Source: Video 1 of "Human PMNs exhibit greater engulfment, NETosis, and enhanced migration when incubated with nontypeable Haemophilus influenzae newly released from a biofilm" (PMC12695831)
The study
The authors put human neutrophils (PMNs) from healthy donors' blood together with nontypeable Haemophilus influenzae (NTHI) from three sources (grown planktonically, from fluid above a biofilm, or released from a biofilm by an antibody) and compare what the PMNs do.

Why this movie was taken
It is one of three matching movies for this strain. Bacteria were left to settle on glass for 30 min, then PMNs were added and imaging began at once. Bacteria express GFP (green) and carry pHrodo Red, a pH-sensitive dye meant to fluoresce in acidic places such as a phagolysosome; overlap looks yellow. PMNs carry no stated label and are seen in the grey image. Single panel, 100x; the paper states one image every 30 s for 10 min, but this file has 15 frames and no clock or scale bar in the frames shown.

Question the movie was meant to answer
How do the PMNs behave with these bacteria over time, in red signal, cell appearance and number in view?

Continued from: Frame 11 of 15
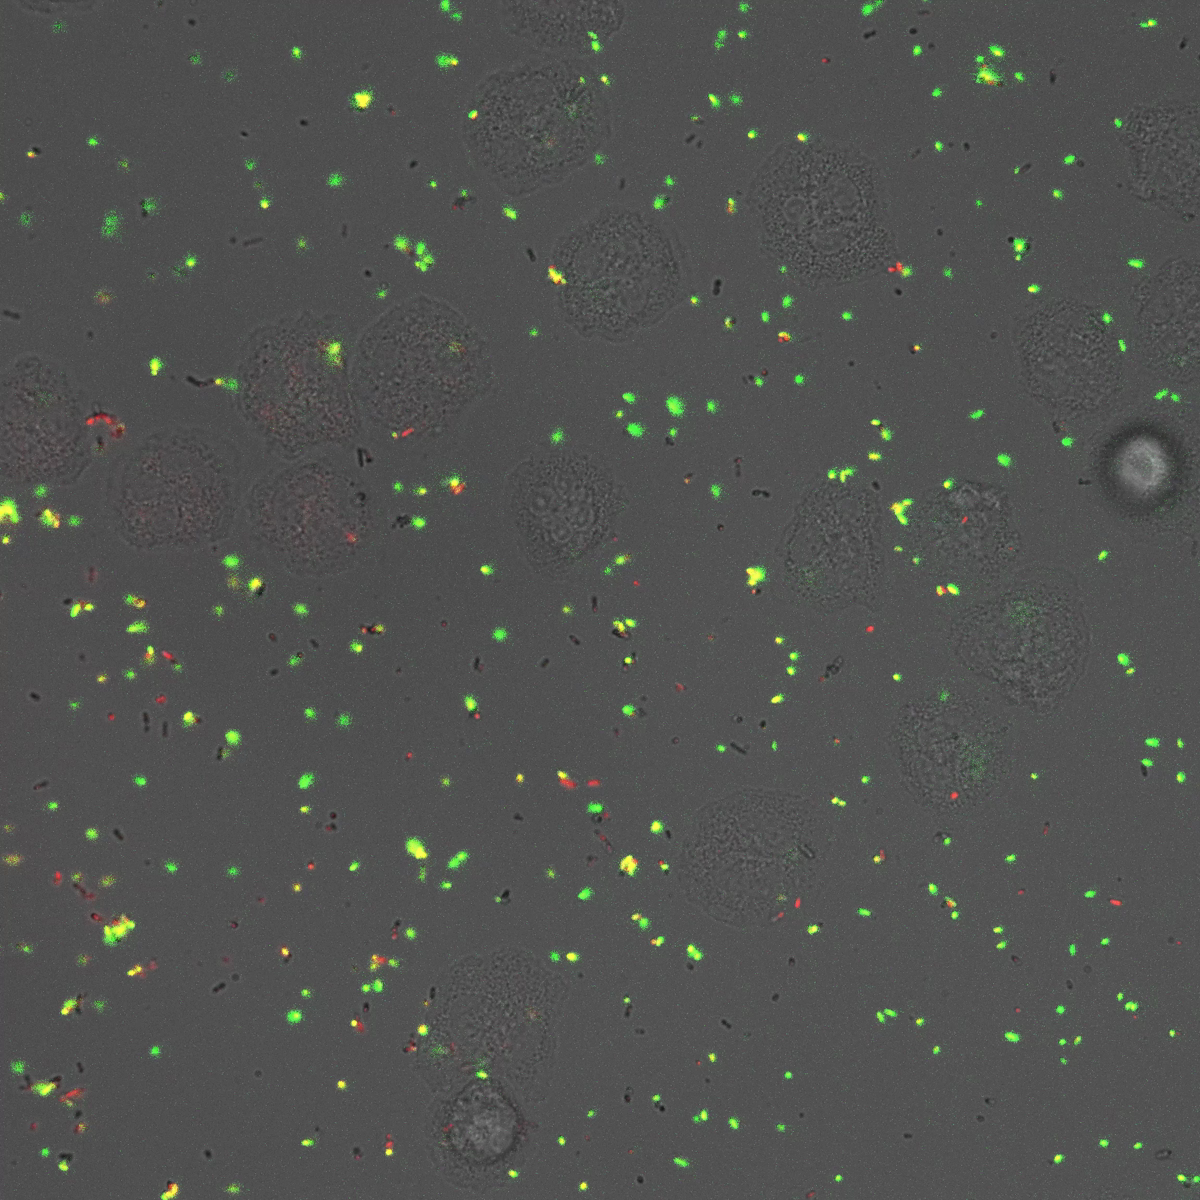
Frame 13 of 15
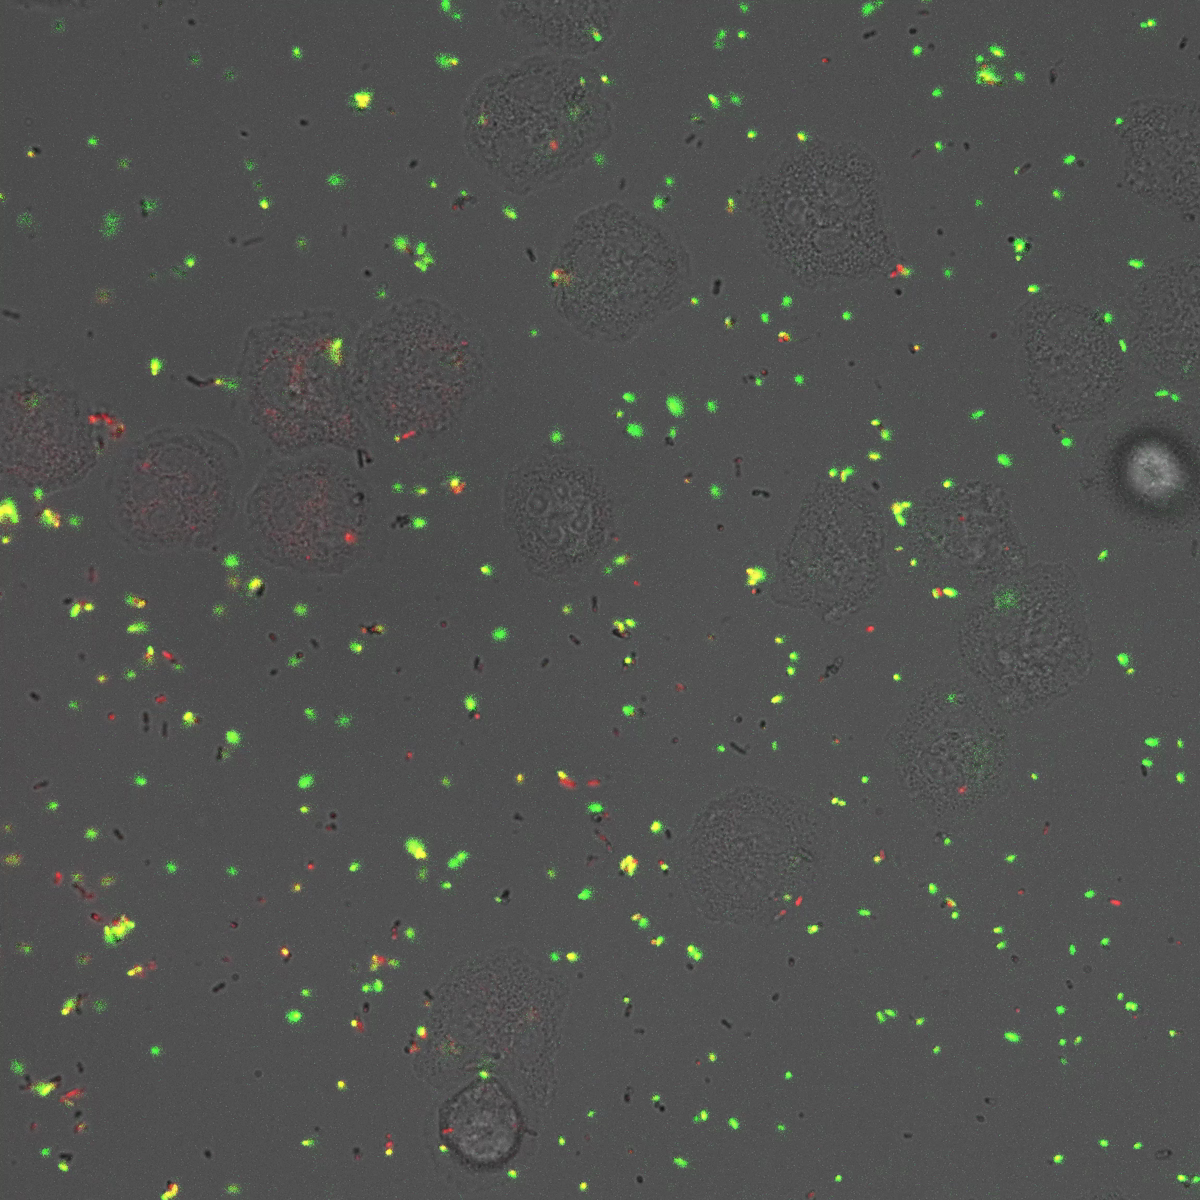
The neutrophils clustered at left now show the best evidence so far for internal acidification. Fine pHrodo speckle strengthens across several of these discs over both steps, and a spot near the edge of the lowest one grows brighter and larger, while free bacteria around them barely change. A spot inside the top disc also brightens. Digested, labelled bacterial material entering small acidic compartments would give such speckle, but cell autofluorescence or bacteria shifting focus could too. The response is uneven: right-hand discs lack the speckle, and the spot in one of them dims.

Those right-hand cells remain mechanically active. One pushes its lower margin outward, and its neighbour extends upward as a GFP haze moves toward that edge and tightens, fitting bacteria carried by the cell.

The bottom neutrophil has not continued to flatten as I suggested; its body now has a sharper, smoother outline with pHrodo spots at its rim. The blurred cell stays round, and none arrive or leave.

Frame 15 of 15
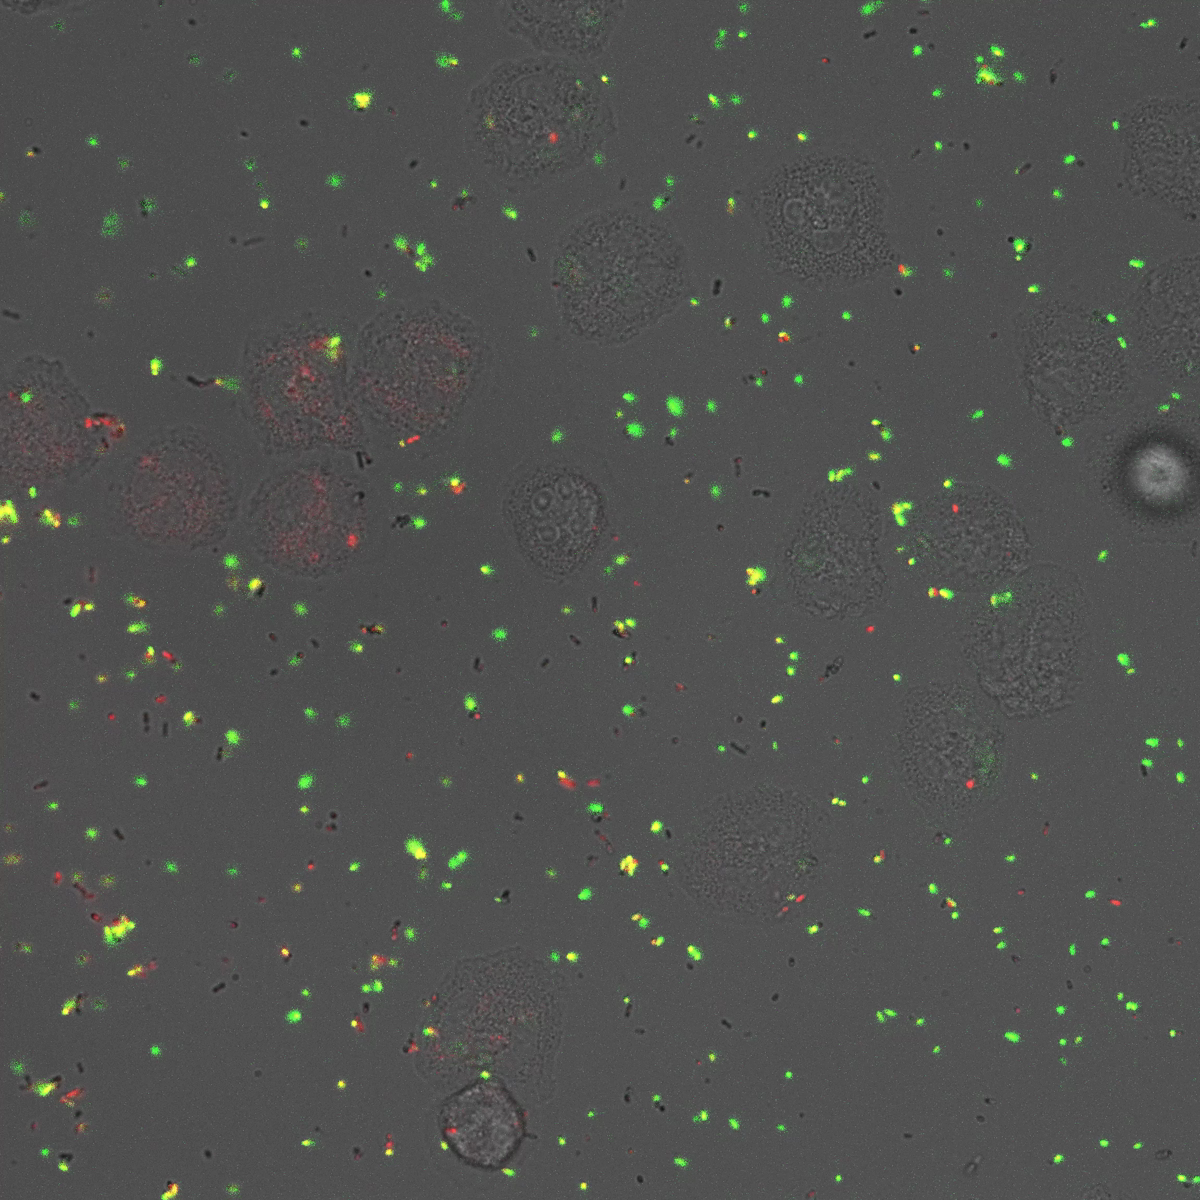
The left-hand neutrophils keep building internal pHrodo signal, which strengthens the case for acidifying compartments. Speckle rises again across all five cells and gathers into coarser patches in the upper one, and the fainter speckle in the disc above the bottom neutrophil roughly doubles. Nearby free bacteria fade slightly rather than brighten, so a general gain in signal is unlikely. Fusion of phagosomes with acidic vesicles would fit, but in human neutrophils engulfing Candida the vacuole turns alkaline for 20–30 minutes (PMC4401748), so the diffuse pattern could equally be taken-up free dye in other acidic vesicles, or autofluorescence. Few spots can be traced to one engulfed bacterium.

The neutrophils still move bacteria. At right, the GFP haze sharpens into bright bacteria at the cell edge, while a doubly labelled spot on the upper central disc fades to haze, from uptake or defocus. The right-hand pHrodo spot that had dimmed brightens again, so its dimming was not a lasting loss.

The compact and blurred cells persist, and no neutrophil visibly bursts: spreading dominated the first half of this movie, followed by a steady pHrodo rise confined to some cells.

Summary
Neutrophils normally grip bacteria, engulf them and fuse granules and acidic vesicles with the phagosome. The paper's 30 s interval would make this movie about 7 min long, but there is no clock. From frame 1 (0 min) to frame 5 (about 2 min), neutrophils landed among settled NTHI and abruptly changed from round cells into broad, thin discs. By frame 9 (about 4 min) nearly all in contact with the glass had spread. They then stayed in place, adjusting their margins and shifting bacteria beneath or beside them. GFP over the cells fell about 40% relative to free bacteria by frame 9, then stayed low. A few hazes sharpened again, so defocus explains part of the loss; displacement, uptake and damage could explain the rest. From frame 8 (about 3.5 min) to frame 15 (about 7 min), diffuse then speckled pHrodo built up steadily inside the left-hand cluster. That suggests acidifying compartments containing labelled material, but few spots trace to one engulfed bacterium. Away from the cells nearly all GFP-positive bacteria stayed visible, although their GFP faded by about a third, so any clearing was confined to bacteria the neutrophils touched.

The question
The movie answers partly. Cell appearance is clear: rounded neutrophils flatten (frames 1 to 9), then reshape in place without obvious bursting. Number in view rises from about 14 to about 22 by frame 5 as cells settle, then hardly changes through frame 15, so I see no loss. pHrodo is less clear. Many free bacteria carry it in frame 1, and it falls by about half by frame 2 and to about 40% by frame 3. Signal inside neutrophils begins at frame 8 and stays uneven: all five left-hand cells, then more weakly the disc above the bottom cell from about frame 10. In Video 3 of the same study pHrodo shows in some neutrophils by frame 2 and fills most by frame 20, so such signal can become much stronger, though display settings may differ. Uptake, membrane integrity and bacterial killing are not resolved, nor is any matched comparison with the other bacterial sources.

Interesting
1. Neighbouring neutrophils at left start gaining pHrodo together, although they flattened at different times, while right-hand cells that flattened equally early do not. Local bacterial dose, shared signals or local dye could explain this. Free bacteria at left also keep their pHrodo while those at right fade, so uneven dye, pH or illumination may contribute. The difference is clear, its cause uncertain. Test with cell-free dye and unlabelled-bacteria controls, bafilomycin to block acidification, and counts of bacteria per cell.

2. Neutrophils spread in place instead of crawling after nearby bacteria. This could be frustrated phagocytosis of a bacteria-coated surface, or adhesion to glass alone, on which neutrophils can spread in under 100 s (PMC5575107). I am confident of the spreading, and fairly confident it is active, since margins later retract and extend. Test with bare glass, β2-integrin or Fc-receptor blockade, an actin inhibitor and a membrane-impermeant DNA dye.

3. Free bacteria lose pHrodo before neutrophils gain it, mostly in the first frame step. Video 4 shows a similar immediate drop. Adding cells and medium may have raised the pH around the bacteria, or the dye may have bleached or leaked. I am confident of the drop, not its cause. Test with bacteria alone, buffers of set pH, and a pH-insensitive second dye.

